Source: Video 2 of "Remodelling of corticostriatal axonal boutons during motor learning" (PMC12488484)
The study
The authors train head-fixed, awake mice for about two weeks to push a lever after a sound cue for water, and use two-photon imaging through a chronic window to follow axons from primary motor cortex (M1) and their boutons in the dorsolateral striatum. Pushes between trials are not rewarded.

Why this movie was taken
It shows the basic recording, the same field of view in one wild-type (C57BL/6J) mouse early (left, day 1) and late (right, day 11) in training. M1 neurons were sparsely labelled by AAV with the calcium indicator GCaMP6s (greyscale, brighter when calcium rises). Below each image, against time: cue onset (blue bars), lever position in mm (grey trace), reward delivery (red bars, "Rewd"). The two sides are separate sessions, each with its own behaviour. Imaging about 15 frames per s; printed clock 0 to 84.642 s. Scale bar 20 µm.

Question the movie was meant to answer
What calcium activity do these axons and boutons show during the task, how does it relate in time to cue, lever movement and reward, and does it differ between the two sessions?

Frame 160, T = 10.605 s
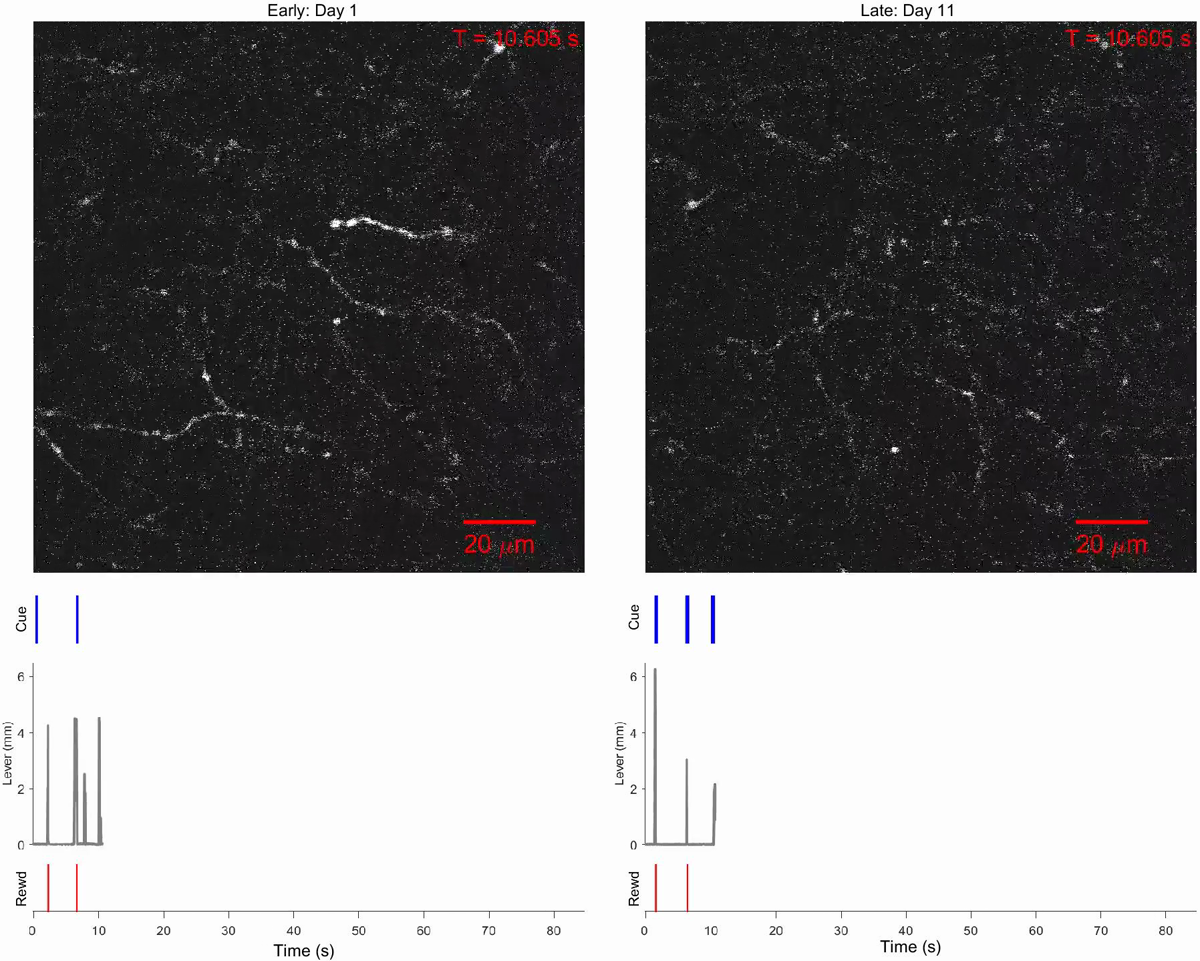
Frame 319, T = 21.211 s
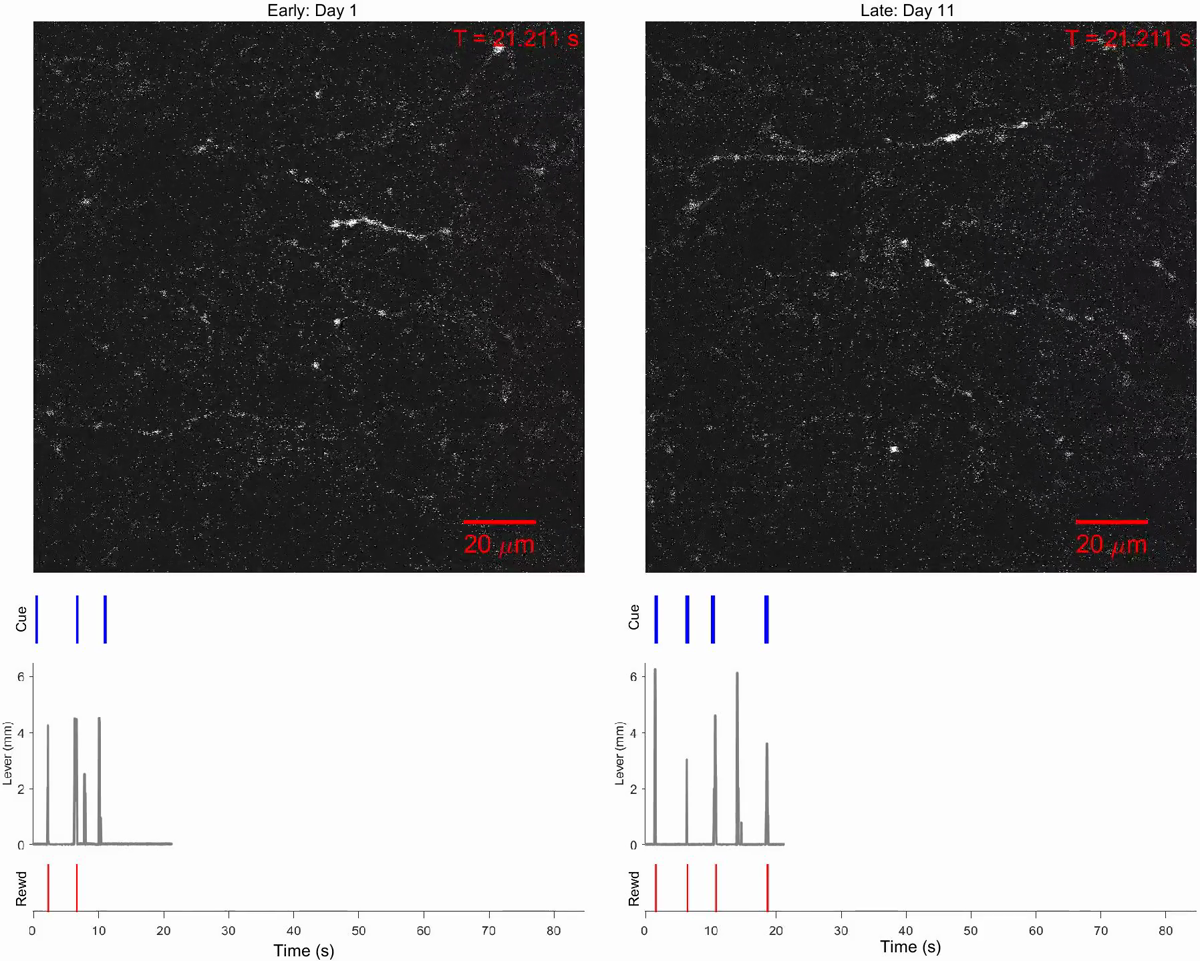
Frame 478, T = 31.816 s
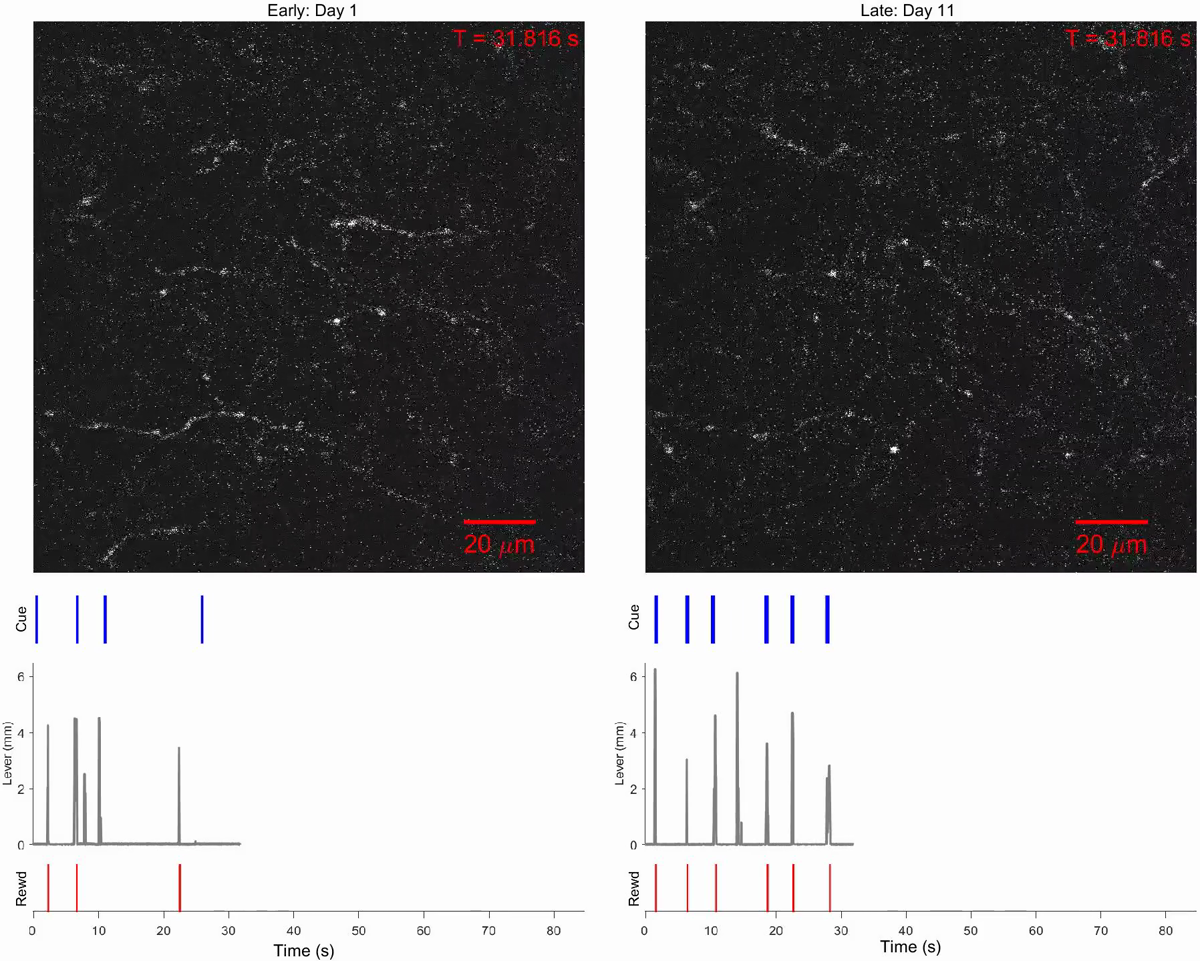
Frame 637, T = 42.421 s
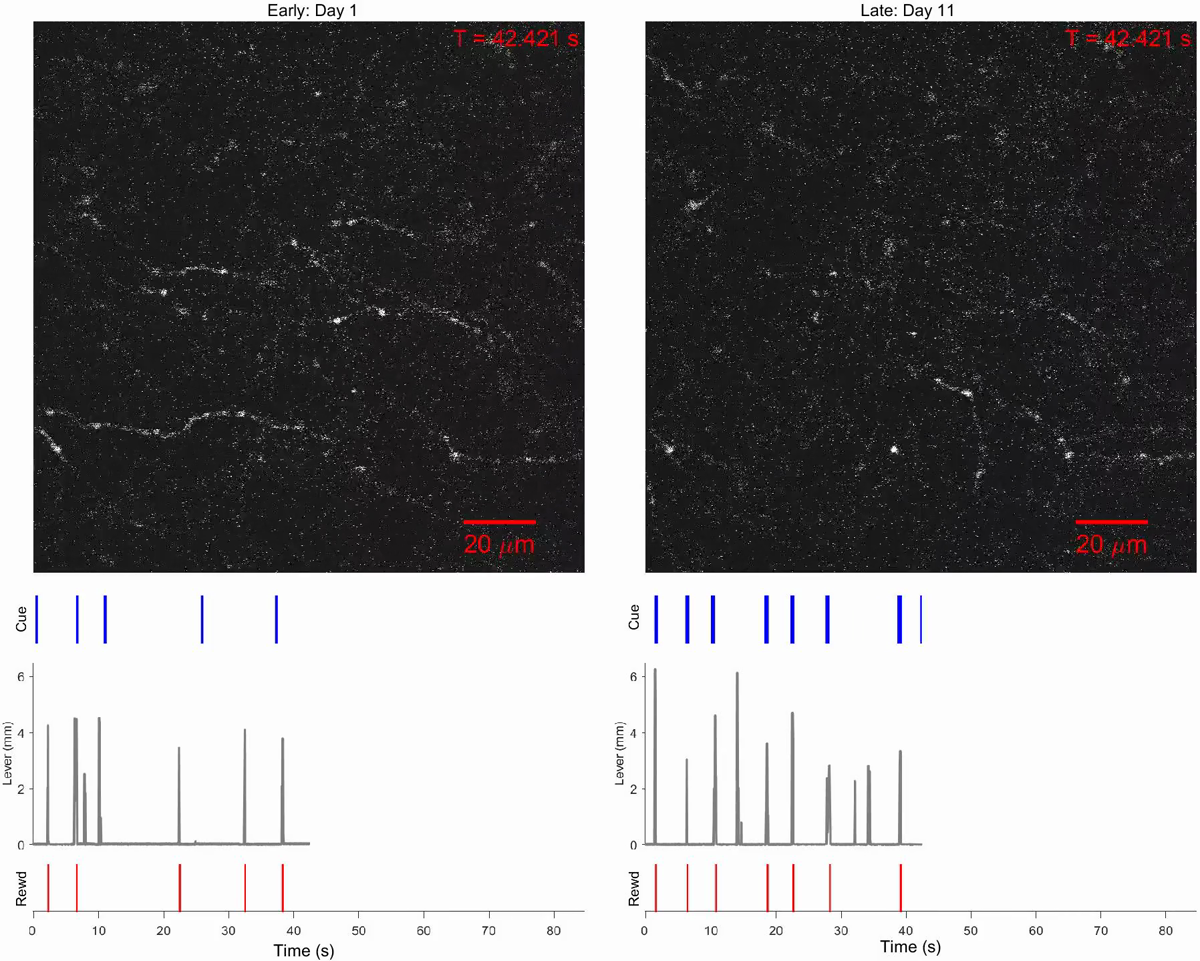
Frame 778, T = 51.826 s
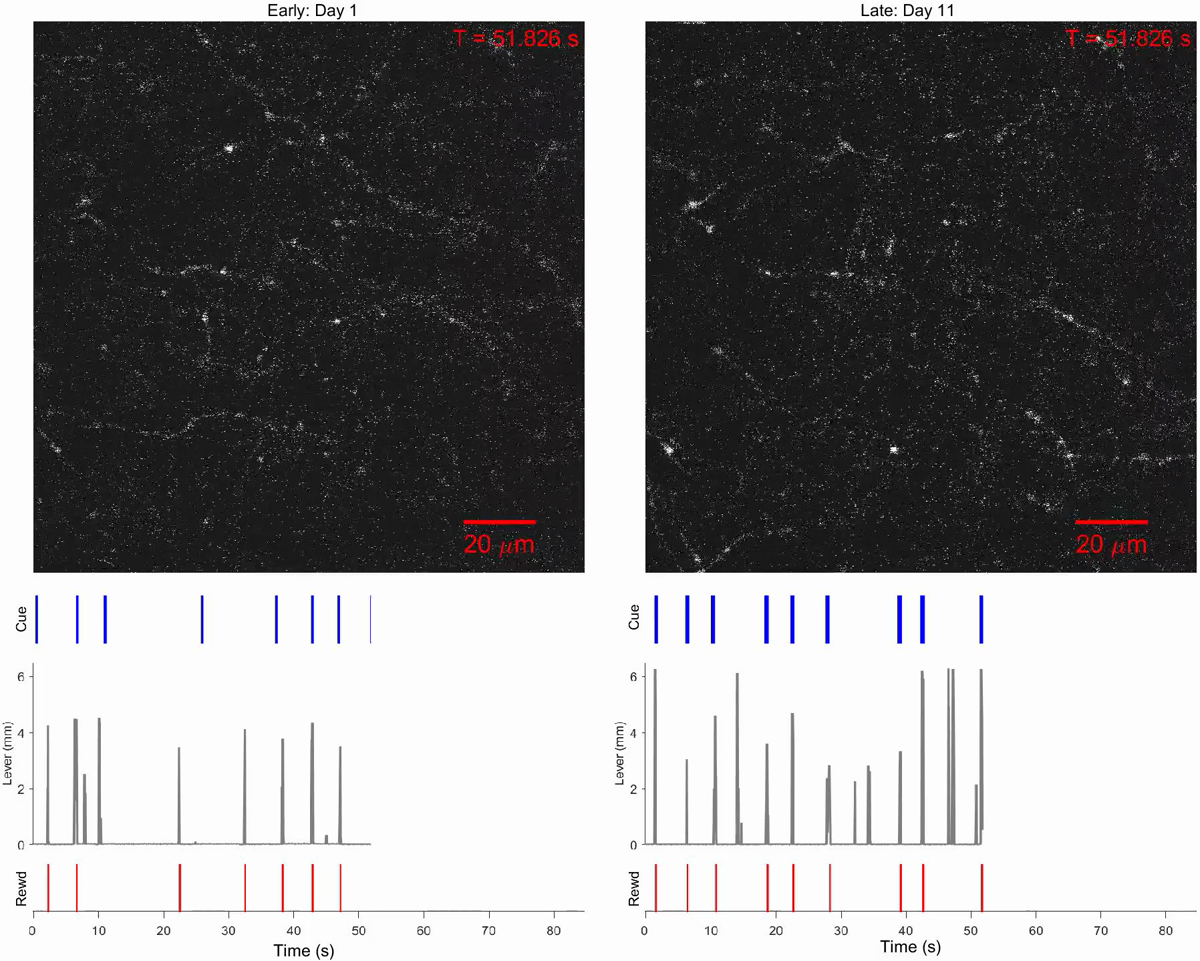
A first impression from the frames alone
A faint axon leading to the steady bright spot appears shortly after rewarded pushes. Seen: a thin, nearly straight line running up to the isolated spot is visible in frames 37, 109, 291 and 653, and more doubtfully in 436 and 1233. It is missing or unclear in most other sampled frames, while the spot itself stays constant. Each of the clear frames falls about 1 s or less after a rewarded push. Inference: this may be a sparsely beaded axon with a short-latency push or outcome signal, and the spot may be a swelling or terminal bulb on it that holds high indicator or saturated calcium. This gives the spot a candidate parent axon, which the notes lacked, and weakens the idea that it is unrelated debris. A chance crossing is still possible.

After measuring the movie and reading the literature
A reward-linked axon beside, not joined to, spot
A faint nerve fibre from motor cortex lit up after all 15 rewarded lever pushes and, partially, after one of four clean unrewarded push bouts, while the steady bright spot beside it did not flash with it, so nothing here shows that the spot belongs to that fibre.

First, what could not be tested: licking is not shown, this axon has no omission trials, there is no z-stack or second colour, and day 1 offers only two usable unrewarded pushes. Claims about cause are therefore inference.

The first reader saw, in a few stills, a thin line leading to a bright spot that never changes, and guessed an axon active after rewarded pushes and the parent of the spot. The line and its timing hold up. The link to the spot does not.

The line runs about 52 µm across the lower left of the day-11 field, and its two halves rise and fall together (r=0.87). It brightened after all 15 rewarded pushes. Of seven unrewarded bouts, only four give a clean test, and one of the four, at 34 s, produced a genuine partial rise (+3.75 against +5.6 to +9.6 after rewards). The axon prefers rewarded pushes in this clip; calling it strictly rewarded-only goes beyond four bouts. Background did not follow, and the spot hardly moved at pushes, so tissue movement is not the cause.

The same path is active on day 1, after 10 of 11 rewards. There the mouse often pushed long after the cue: three of four separated cues gave nothing and one a weak rise. This argues against a plain cue signal. It does not separate reward from pushing, because most unrewarded pushes fell on the tail of a reward response. I withdraw an earlier p value that ignored this.

The spot did not change with the axon. Its unclipped shoulder changed by -1.1±2.2% after rewarded pushes, and an injected 10% change was recovered; under about 5% would be missed. The response fades before the spot and points about 2 µm below it, and on day 1 the axon's signal ends in the same place with no such spot. A neighbour is more likely (about 75%) than a bulb on this axon.

The paper already describes axons and boutons of this kind, their timing, cue and reward tests and stability. The spot is visible in Fig. 1h without comment.

One measurement was not found in the parts read: in this axon the rise moved from 0.81 to 0.19 s after reward. It was noticed after looking, in one axon; one other structure agrees and one goes the opposite way. Faster licking would explain it. Lick-aligned traces would decide. Preference for rewarded pushes appears in one of two other movies opened, the thalamostriatal one.

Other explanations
1) Spot is a terminal bulb or saturated swelling on this axon. For: the line's strong signal stops about 2 µm away; the core is partly clipped; changes under about 5% would be missed. Against: shoulder flat with 10% detectable, response points below it, axon ends at the same place on day 1 without it. About 20-25%.

2) Motion or focus artefact. Against: three unrewarded bouts, two with pushes of about 6 mm, give nothing; background flat; spot centroid moves under 0.5 px. Under 3%.

3) Axon responds to both push types, unrewarded less often. For: 1 of 4 clean unrewarded bouts on day 11; only 2 usable on day 1. About 35%.

4) Cue signal. For: every rewarded push follows a cue and on day 11 the two almost coincide; one of 4 separated day-1 cues has a weak rise. Against: the other 3 are flat. About 10%; a cue response learned by day 11 is not excluded.

5) Licking or water consumption. Fits both days, including later responses on day 1. Not separable from reward. About 40-50% as the immediate driver.

6) Spot is autofluorescent debris or a swelling of another axon: cannot tell with one plane and one channel.

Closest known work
Nearest: PMC12488484 (source, opened): RM-only axons and boutons in the same task and field. Left as new: only this single example's trace and its one-axon latency change.

PMC11195117 (preprint, opened by keyword): same study; keywords gave no latency-shift result.

PMC8856656 (eLife 2022, opened by keyword): reward-related M1 pyramidal somata in naive mice, mostly non-lick cells, reward response falling with conditioning. Differs: somata, no lever task.

PMC10601372 (J Neurosci 2023, opened by keyword): M1 layer 5a IT somata in a lever task with lick and reward terms. Differs: no axons.

PMC13541488 (search result only, not opened): orbitofrontal activity moving from reward- to action-aligned. Different area.

PMC5001708 (search result only, not opened): reward signal in motor cortex, higher for unrewarded trials.

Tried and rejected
Withdrawn on rechecking: day-1 p=0.0007 'rewards versus unrewarded pushes and cues' (contaminated baselines, one cue omitted); '1 of 7' unrewarded on day 11 as a clean count (only 4 bouts are clean); 'isolated' day-1 unrewarded pushes.
Rejected: motion and brightness artefact; spot as a co-active part of the axon, within the detection limit.
Against or unclear: rise at 34.2 s on day 11; weak rise after the 26.0 s cue and missed reward at 6.7 s on day 1; opposite latency change at row 488, x 81 (0.28 s day 1, 0.56 s day 11); weak signal beyond the spot at x=264.
The field-wide latency comparison was mostly pieces of this same axon and settles nothing. Every third frame limits timing to 0.2 s.

